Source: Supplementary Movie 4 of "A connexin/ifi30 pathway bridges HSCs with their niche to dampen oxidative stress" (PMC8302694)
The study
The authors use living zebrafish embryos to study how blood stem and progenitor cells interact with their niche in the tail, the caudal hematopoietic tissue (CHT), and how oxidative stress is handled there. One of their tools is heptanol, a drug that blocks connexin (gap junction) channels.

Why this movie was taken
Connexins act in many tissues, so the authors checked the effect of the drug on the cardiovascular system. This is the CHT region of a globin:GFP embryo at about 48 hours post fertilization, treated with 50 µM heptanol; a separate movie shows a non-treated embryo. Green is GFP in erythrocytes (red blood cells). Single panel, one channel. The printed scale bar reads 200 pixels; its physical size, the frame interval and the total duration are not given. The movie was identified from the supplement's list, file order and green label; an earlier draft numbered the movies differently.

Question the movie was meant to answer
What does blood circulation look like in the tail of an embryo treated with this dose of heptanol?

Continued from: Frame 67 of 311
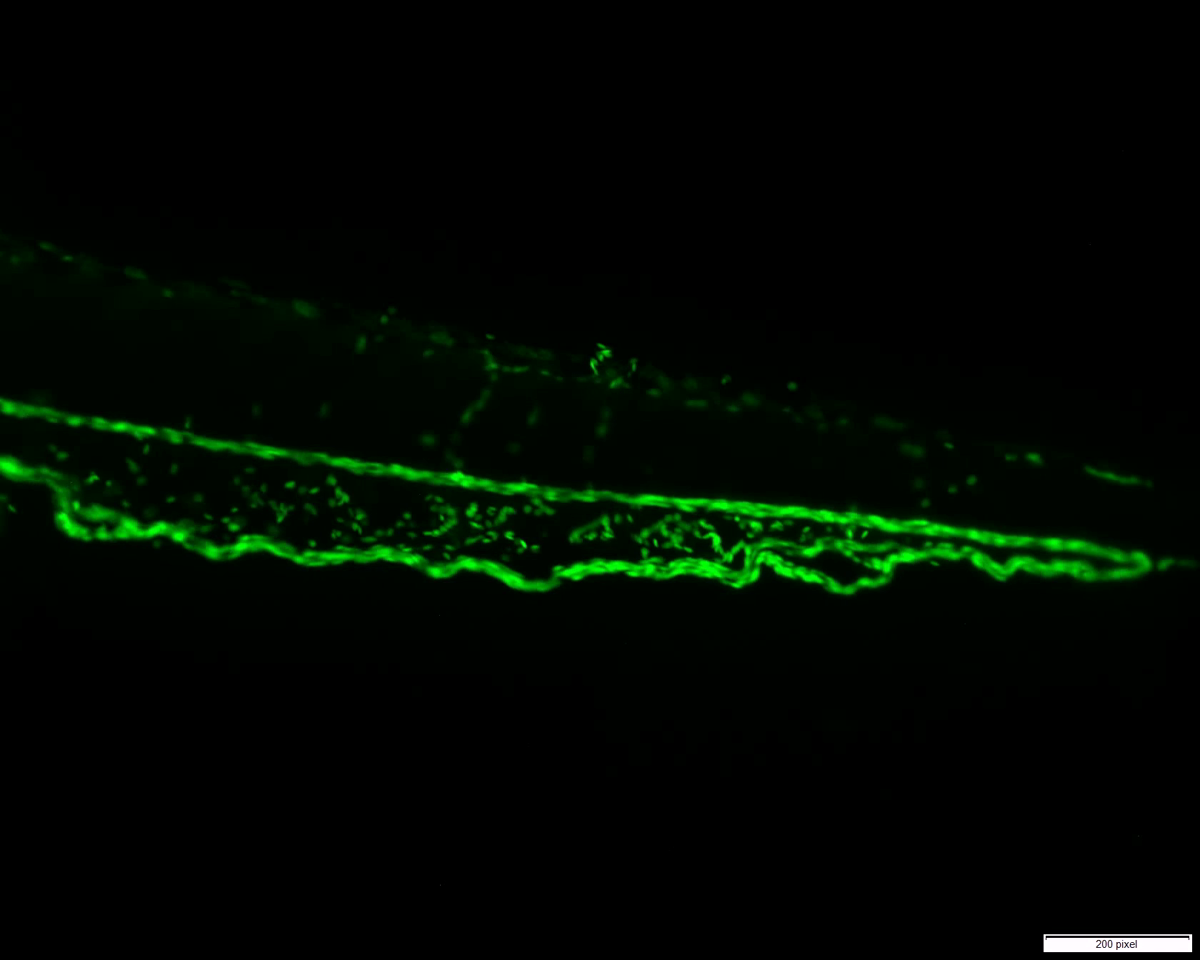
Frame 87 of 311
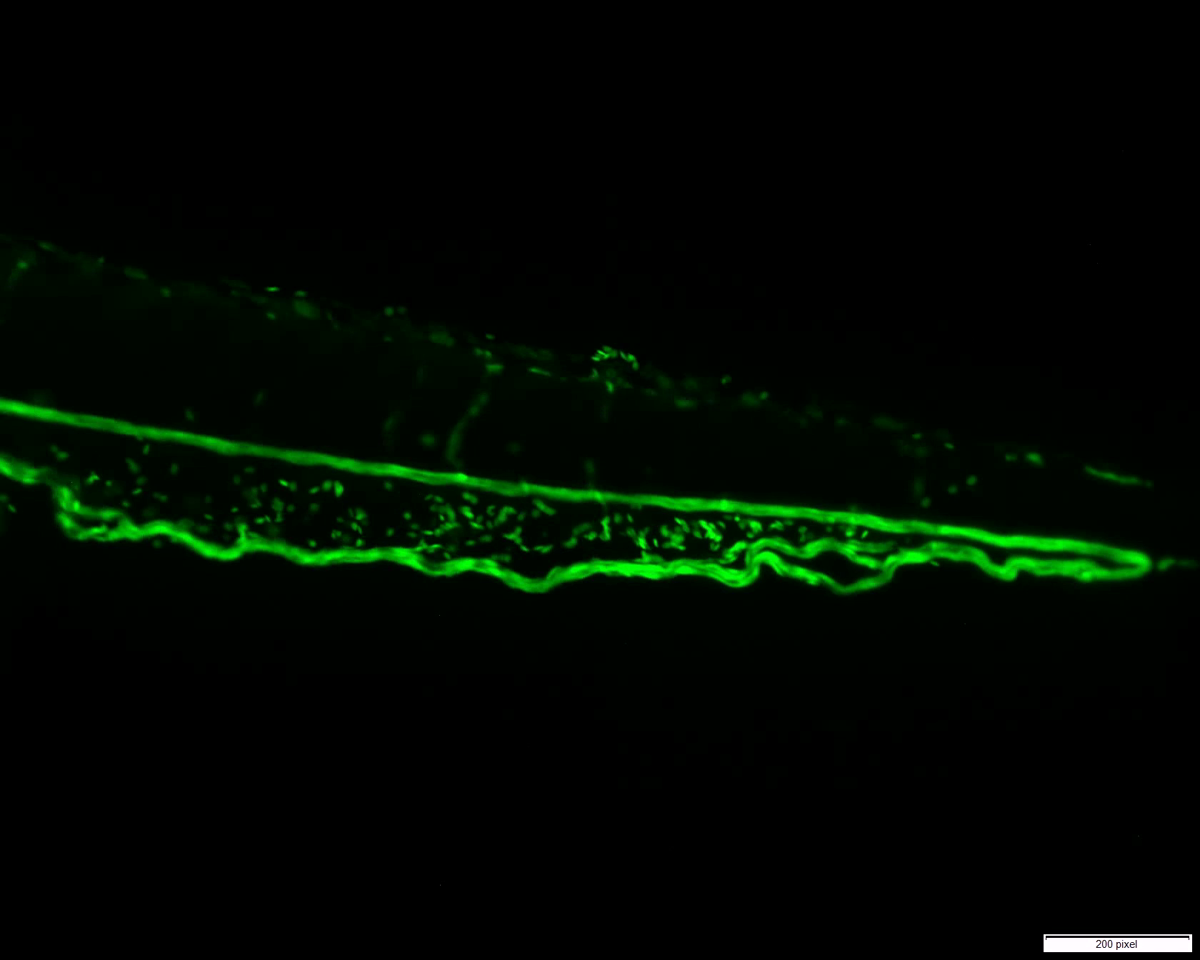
The batch that entered the plexus at frames 61 to 65 now moves on as a compact train: it bends trunkward at 67, lies halfway along the channel just above the vein at 71 to 74 and nears that channel's next bend by 77. The draining branch therefore supplies this niche channel directly.

The heart's pulse shows at several levels of the tree, damped as the vessels become finer. Aortic erythrocytes run together at frame 70, separate at 71 to 74 so clearly that a short gap opens in the column, blur at 75 to 76, are grainy at 77 to 79 and again at 84, and form a smooth column at 86 to 87. In that last surge the lower part of the bent intersegmental vessel also smears into a streak rising from the aorta, which supports an arterial stream there; slow cells sinking in the same place probably lie in an overlapping vein. Plexus cells stay distinct at the same moment, so they move far more slowly, probably because flow divides among many channels; such slow flow might help stem cells lodge.

The side circuit turns over again: the draining file lengthens toward the aorta by 74 and has thinned to a few cells by 87. The vein's lower limb turns patchy at 74 and 84 and is continuous at 87. Nothing suggests that circulation is failing under heptanol.

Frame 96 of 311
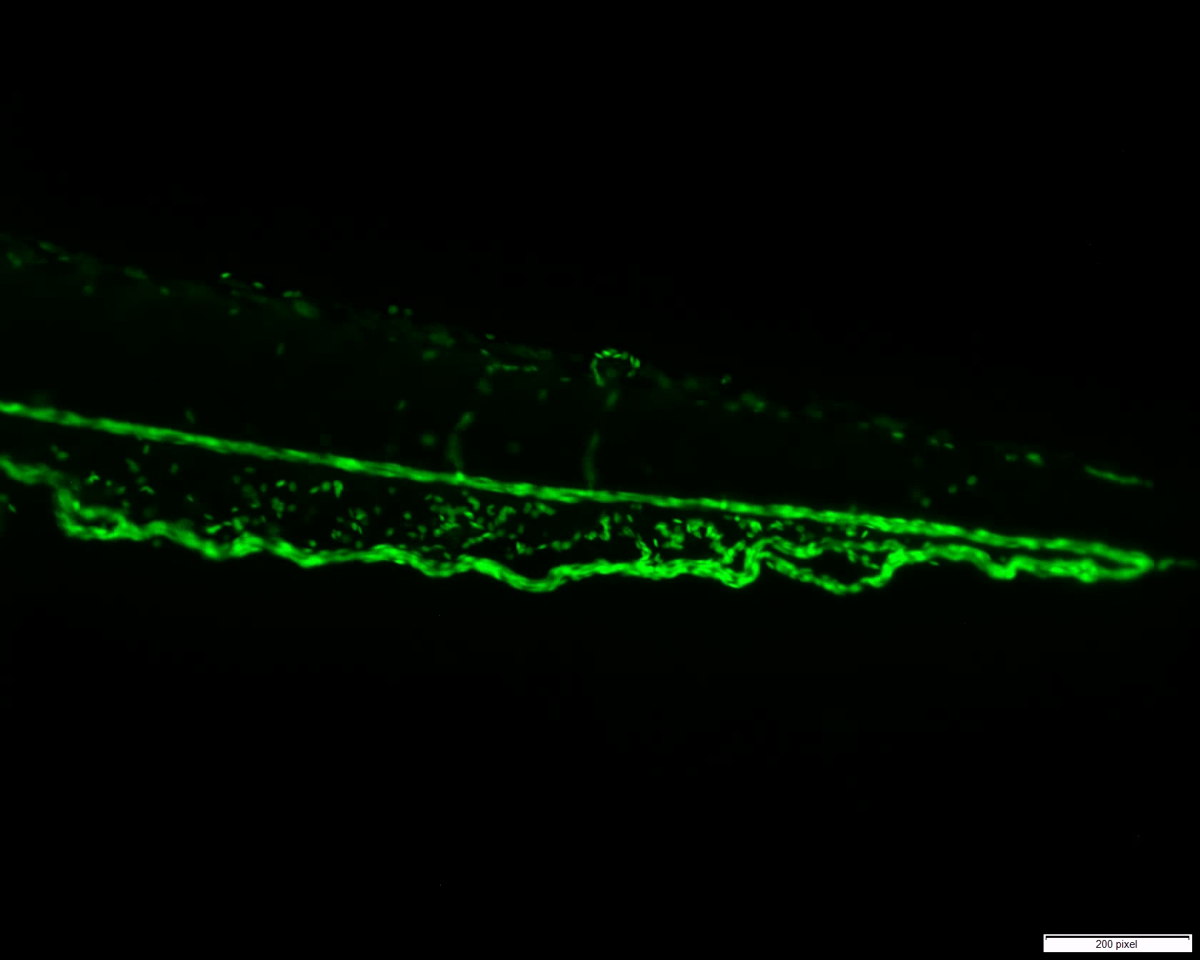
The heart completes two clear surges within this stretch, while the draining side branch flows on more evenly. Erythrocytes in the aorta and vein blur at frame 87, separate by 89, show small gaps at 90 and blur again at 91 to 93; they are grainy once more at 95 to 96. The surges are thus between five and six frames apart, as before, although this cannot be converted to beats per minute.

Beneath the dorsal ring, a file starts down around 87 to 90, is halfway by 91 to 93 and extends to the aorta by 95. Cells here cover the branch in roughly eleven frames, about two heartbeats, without a visible halt between surges, so little of the pulse survives in it; the circuit through the dorsal vessel has already damped the beat. A new short file in the dorsal vessel heads toward the ring, so the circuit is being resupplied.

In the plexus, cells string out along one channel above the vein while many others hold their places. Strong pumping and uneven niche perfusion therefore continue under heptanol.

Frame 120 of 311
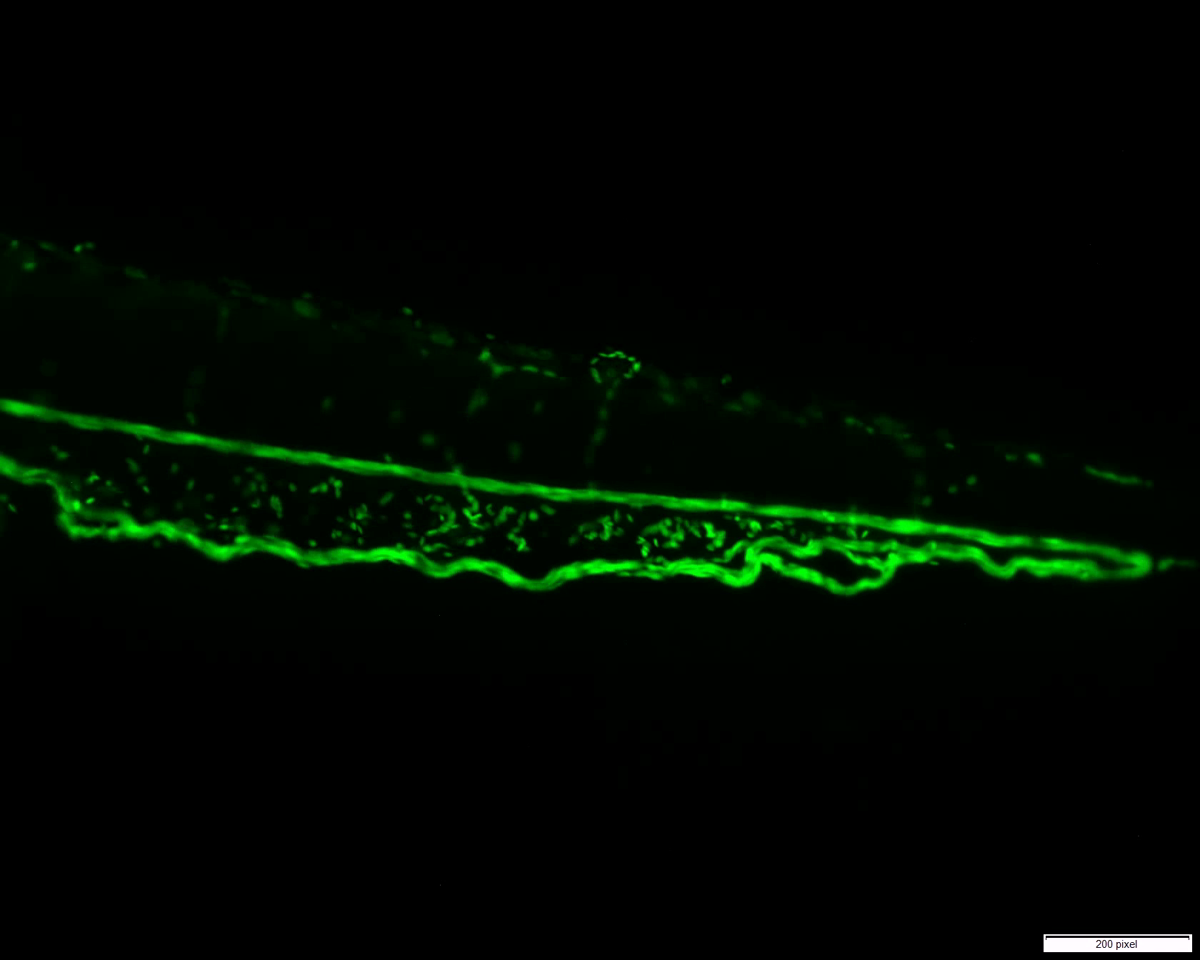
The draining branch beneath the ring briefly runs out of cells, and the shortage then passes into the niche. The file that had reached the aorta at frame 96 has mostly left by 100, and the branch is nearly empty at 101 to 105. A matching cell-poor stretch drifts along the plexus channel above the vein from about 111 and leaves it almost clear at 120. The channel therefore empties because fewer erythrocytes arrive; nothing shows that it closes.

Supply returns by 120, when cells line the dorsal vessel beyond the bend and a new file runs from the ring almost to the aorta. The bent intersegmental vessel smears into a streak around 104 and is nearly empty at 120.

A second branch nearer the tail now fills: a cell stands midway up it at 104 and cells line it by 112 to 120. The three small cells beside it never move, so they probably sit in a stagnant vessel.

Aortic blood is smooth at 101 to 103, grainy at 106 to 107, smooth at 108 to 109, grainy with short gaps at 116 and smooth again by 118 to 120. The heart still delivers pulses to fine branches under heptanol.

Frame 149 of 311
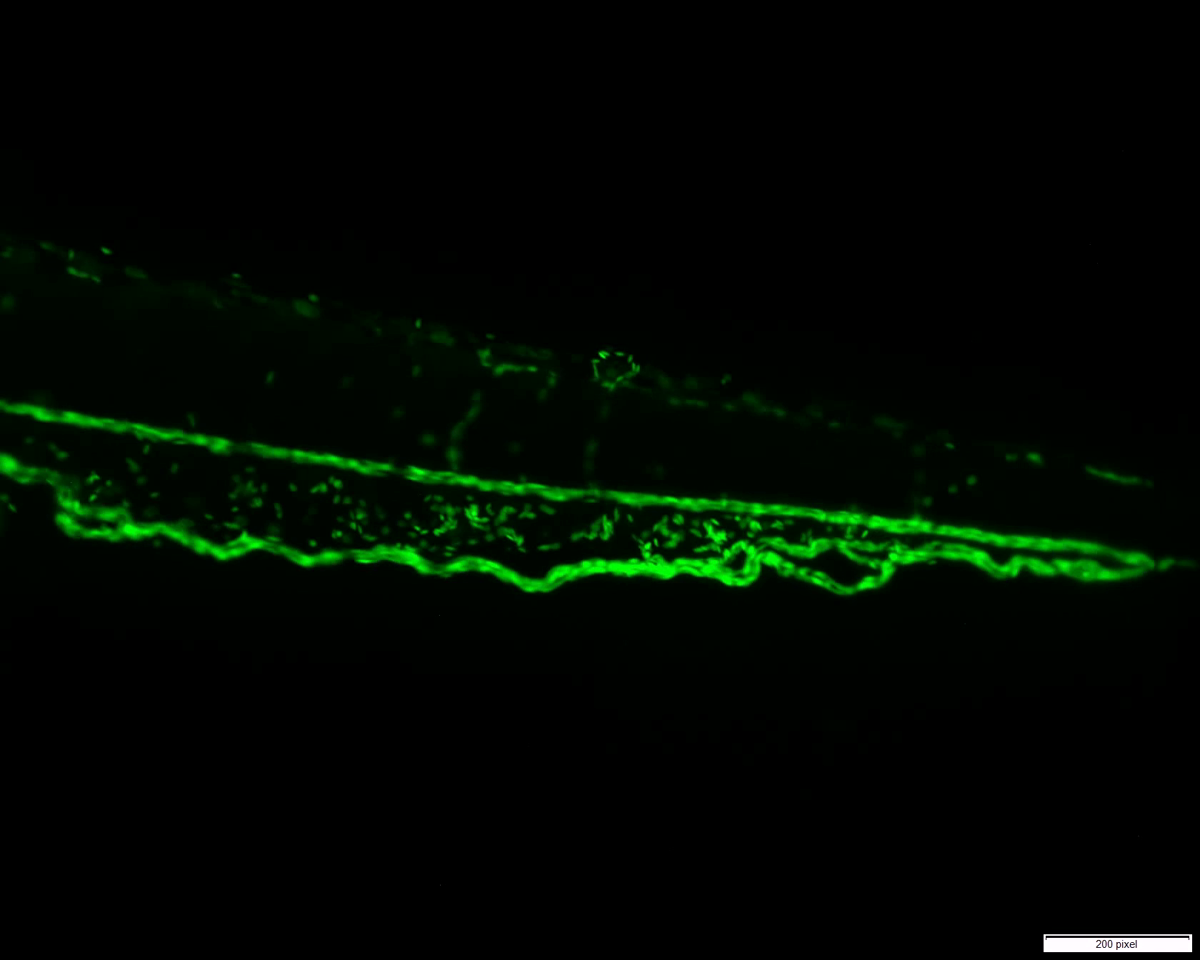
Blood leaving the dorsal circuit refills the string in the plexus. The draining file seen at frame 120 reaches the aorta by 125, and at 130 erythrocytes stand as a short column just beneath it. By 131 to 135 a string of cells runs from there toward the trunk, just above the vein, and by 144 it has thinned again. Groups of cells can be followed across the aorta and into the channel, where they move about half as fast as in the branch, so side-branch batches do feed this niche channel. The supply is renewed: new files leave the ring at 130 and 144, and the bent intersegmental vessel, nearly empty at 120, carries cells again. Between that vessel and the ring, a faint cell sinks down another segmental vessel from 121 and nears the aorta by 139.

Aortic blood is smooth at 125, 130 and 135 to 136 and again at 146, and grainy between, most clearly at 131 to 134 and at 139. The surges keep their spacing of a little over five frames, so nothing suggests slowing. Patchy blood in the vein's lower limb resembles earlier transient gaps. Circulation persists under heptanol.

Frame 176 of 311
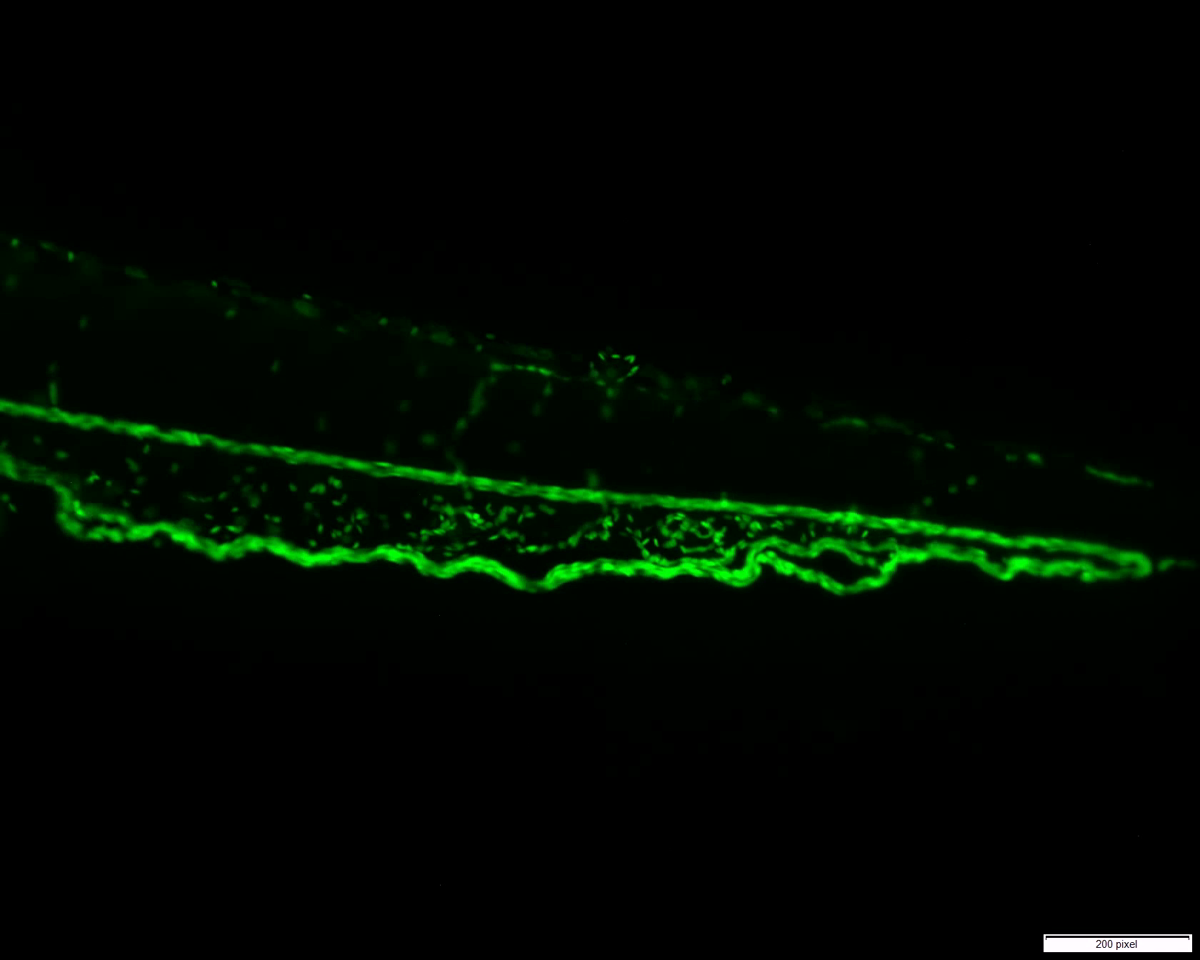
A segmental branch near the trunk now drains a clear batch. A short file of erythrocytes leaves the dorsal vessel there around frames 153 to 158, sinks steadily and lies just above the aorta by 176, so this branch is probably a segmental vein. Nearer the tail, cells rise from the aorta at 153 to 158, then spread along the dorsal vessel toward the trunk by 176, confirming that branch as a feeder. The draining branch beneath the ring thus receives blood along the dorsal vessel from both sides, from the bent vessel and from feeders nearer the tail.

Beneath the ring, a new batch descends from 153, reaches the aorta by about 163 and has mostly left by 176. The string above the vein reappears at 163 and lasts to 176. It began with the preceding batch and continues with this one, as expected if the branch supplies this channel of the niche.

Aortic blood is smooth at 157, 163, 168 and 171 to 173 and grainy between, most clearly at 154 to 155 and 160, so the beat keeps its earlier spacing. Feeding and drainage both continue under heptanol.

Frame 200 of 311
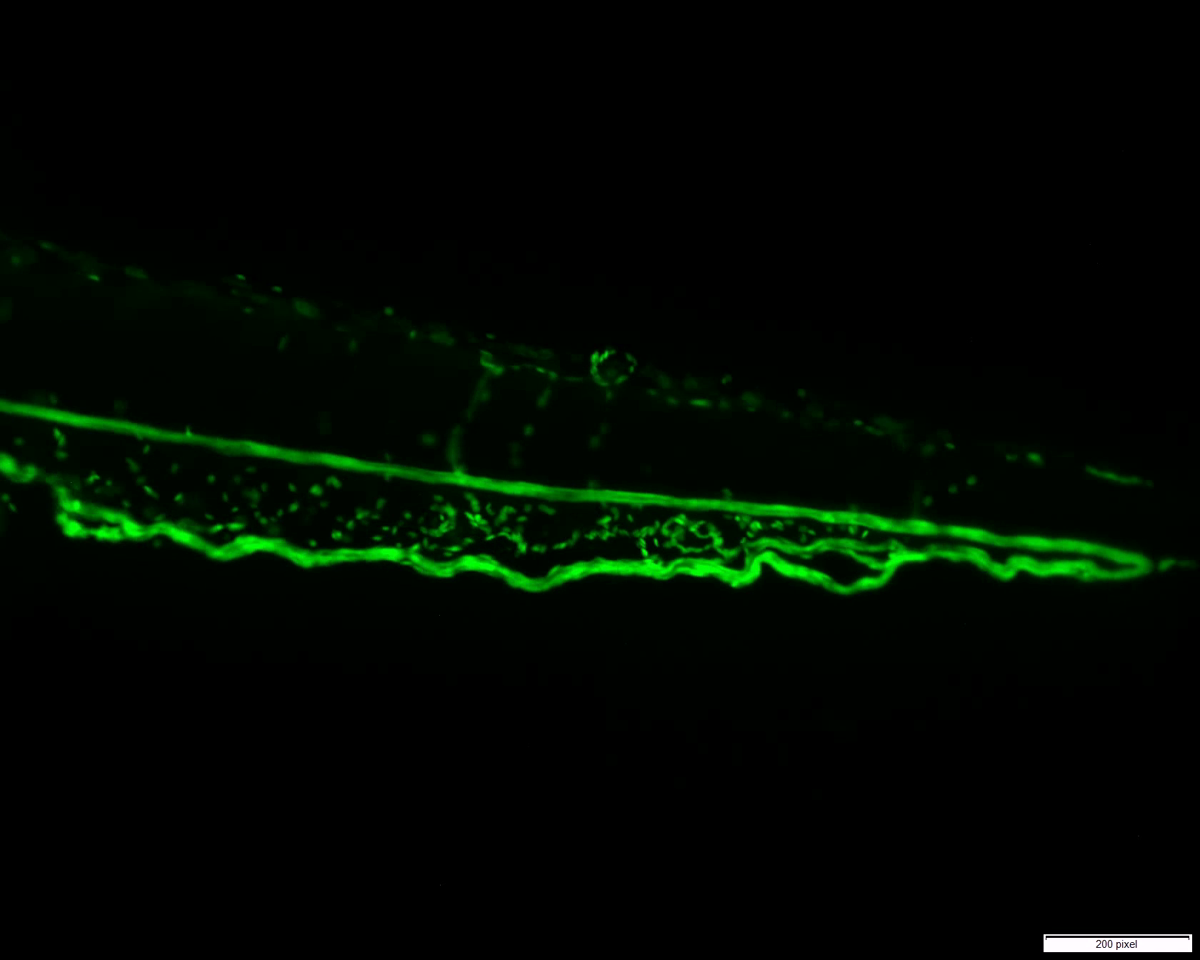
The trunk-side segmental branch now completes its drainage into the niche. Its short file of erythrocytes, just above the aorta at frame 176, meets the aorta's dorsal edge by 180, crosses its level at 184 to 188, emerges beneath by 192 and sinks into the plexus by 200. The file stays compact while aortic cells blur at 184, so it probably passes beside the aorta rather than joining its fast stream.

Beneath the ring, another batch reaches the aorta at 180 and has largely left by 188. A third branch, between the ring and the bent intersegmental vessel, also drains: a cell near its top at 178 to 180 sinks past halfway by 190 and approaches the aorta by 200, with others following above it. It moves several times more slowly than cells beneath the ring, so neighbouring drains carry very different flows. Venous branches thus supply the plexus at several points.

Aortic blood is grainy at 176, smooth at 184, grainy with gaps at 192 and smooth at 200; the bent vessel smears during both smooth phases, as expected of an arterial branch feeling the pulse. Pumping and side-branch drainage persist under heptanol.

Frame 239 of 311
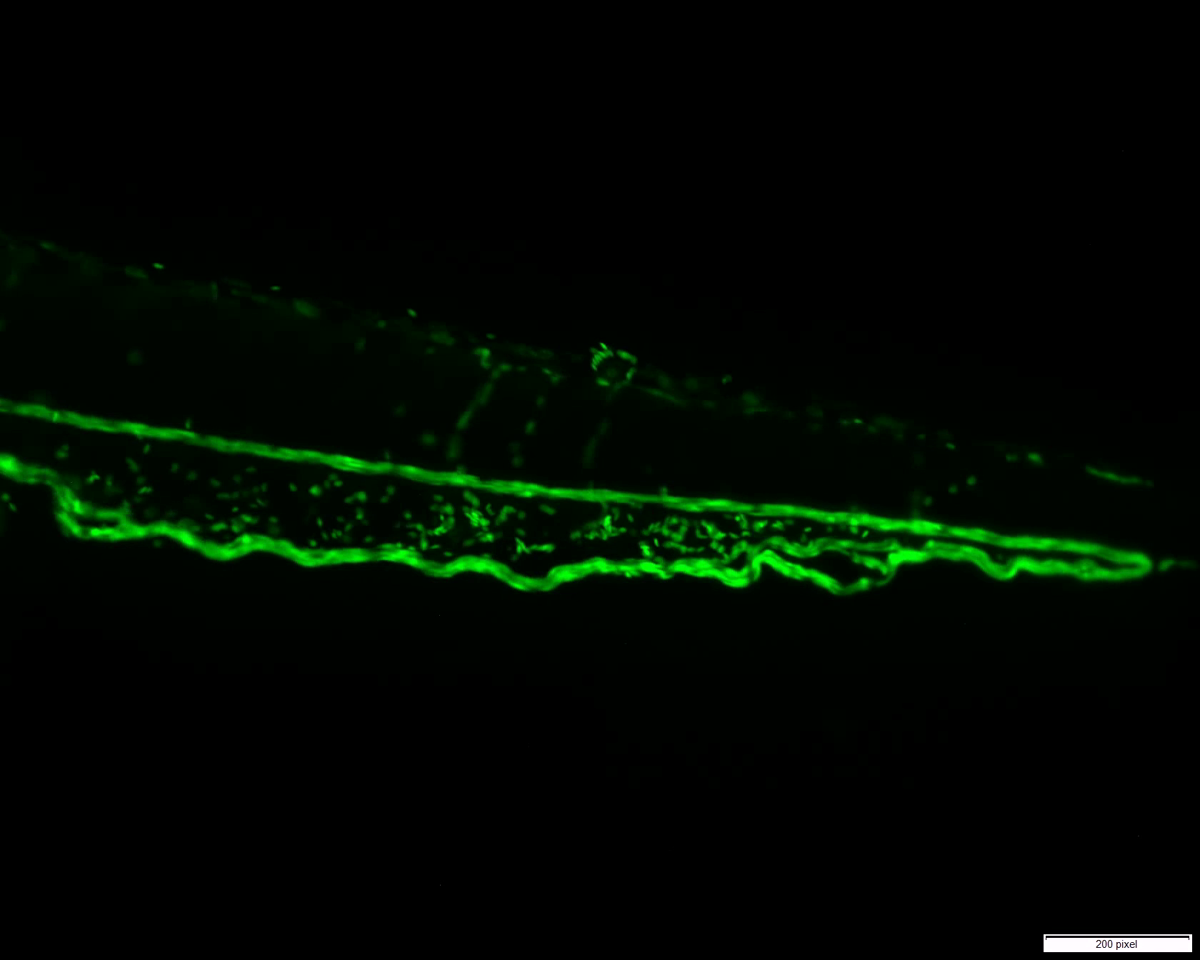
The draining branch beneath the dorsal ring keeps delivering blood to the niche in overlapping batches. Its file of erythrocytes lengthens at frame 207 and reaches the aorta by 213 to 219, when cells appear just beneath. A new file leaves the ring at 226 while the previous batch stands as a column in the plexus; it reaches the aorta by 233, and another lies midway by 239. Plexus cells cluster below the crossing. The break in the string toward the trunk is a cell-poor gap moving along the channel, probably following a sparse spell in the branch soon after 200.

The third branch keeps draining slowly. Its cells stand at similar heights at 200 and 239, but the views between show each sinking and being replaced from above, so the resemblance is replacement rather than arrest. On the trunk side, another single cell descends its segmental branch, reaches the aorta by about 230 and is passing it at 234.

Aortic blood is patchy at 213, smooth at 233 and regaining grain at 239, and the bent vessel smears again at 233. Surges still recur a little over five frames apart, so the heart drives side-branch turnover under heptanol at an unchanged rhythm.

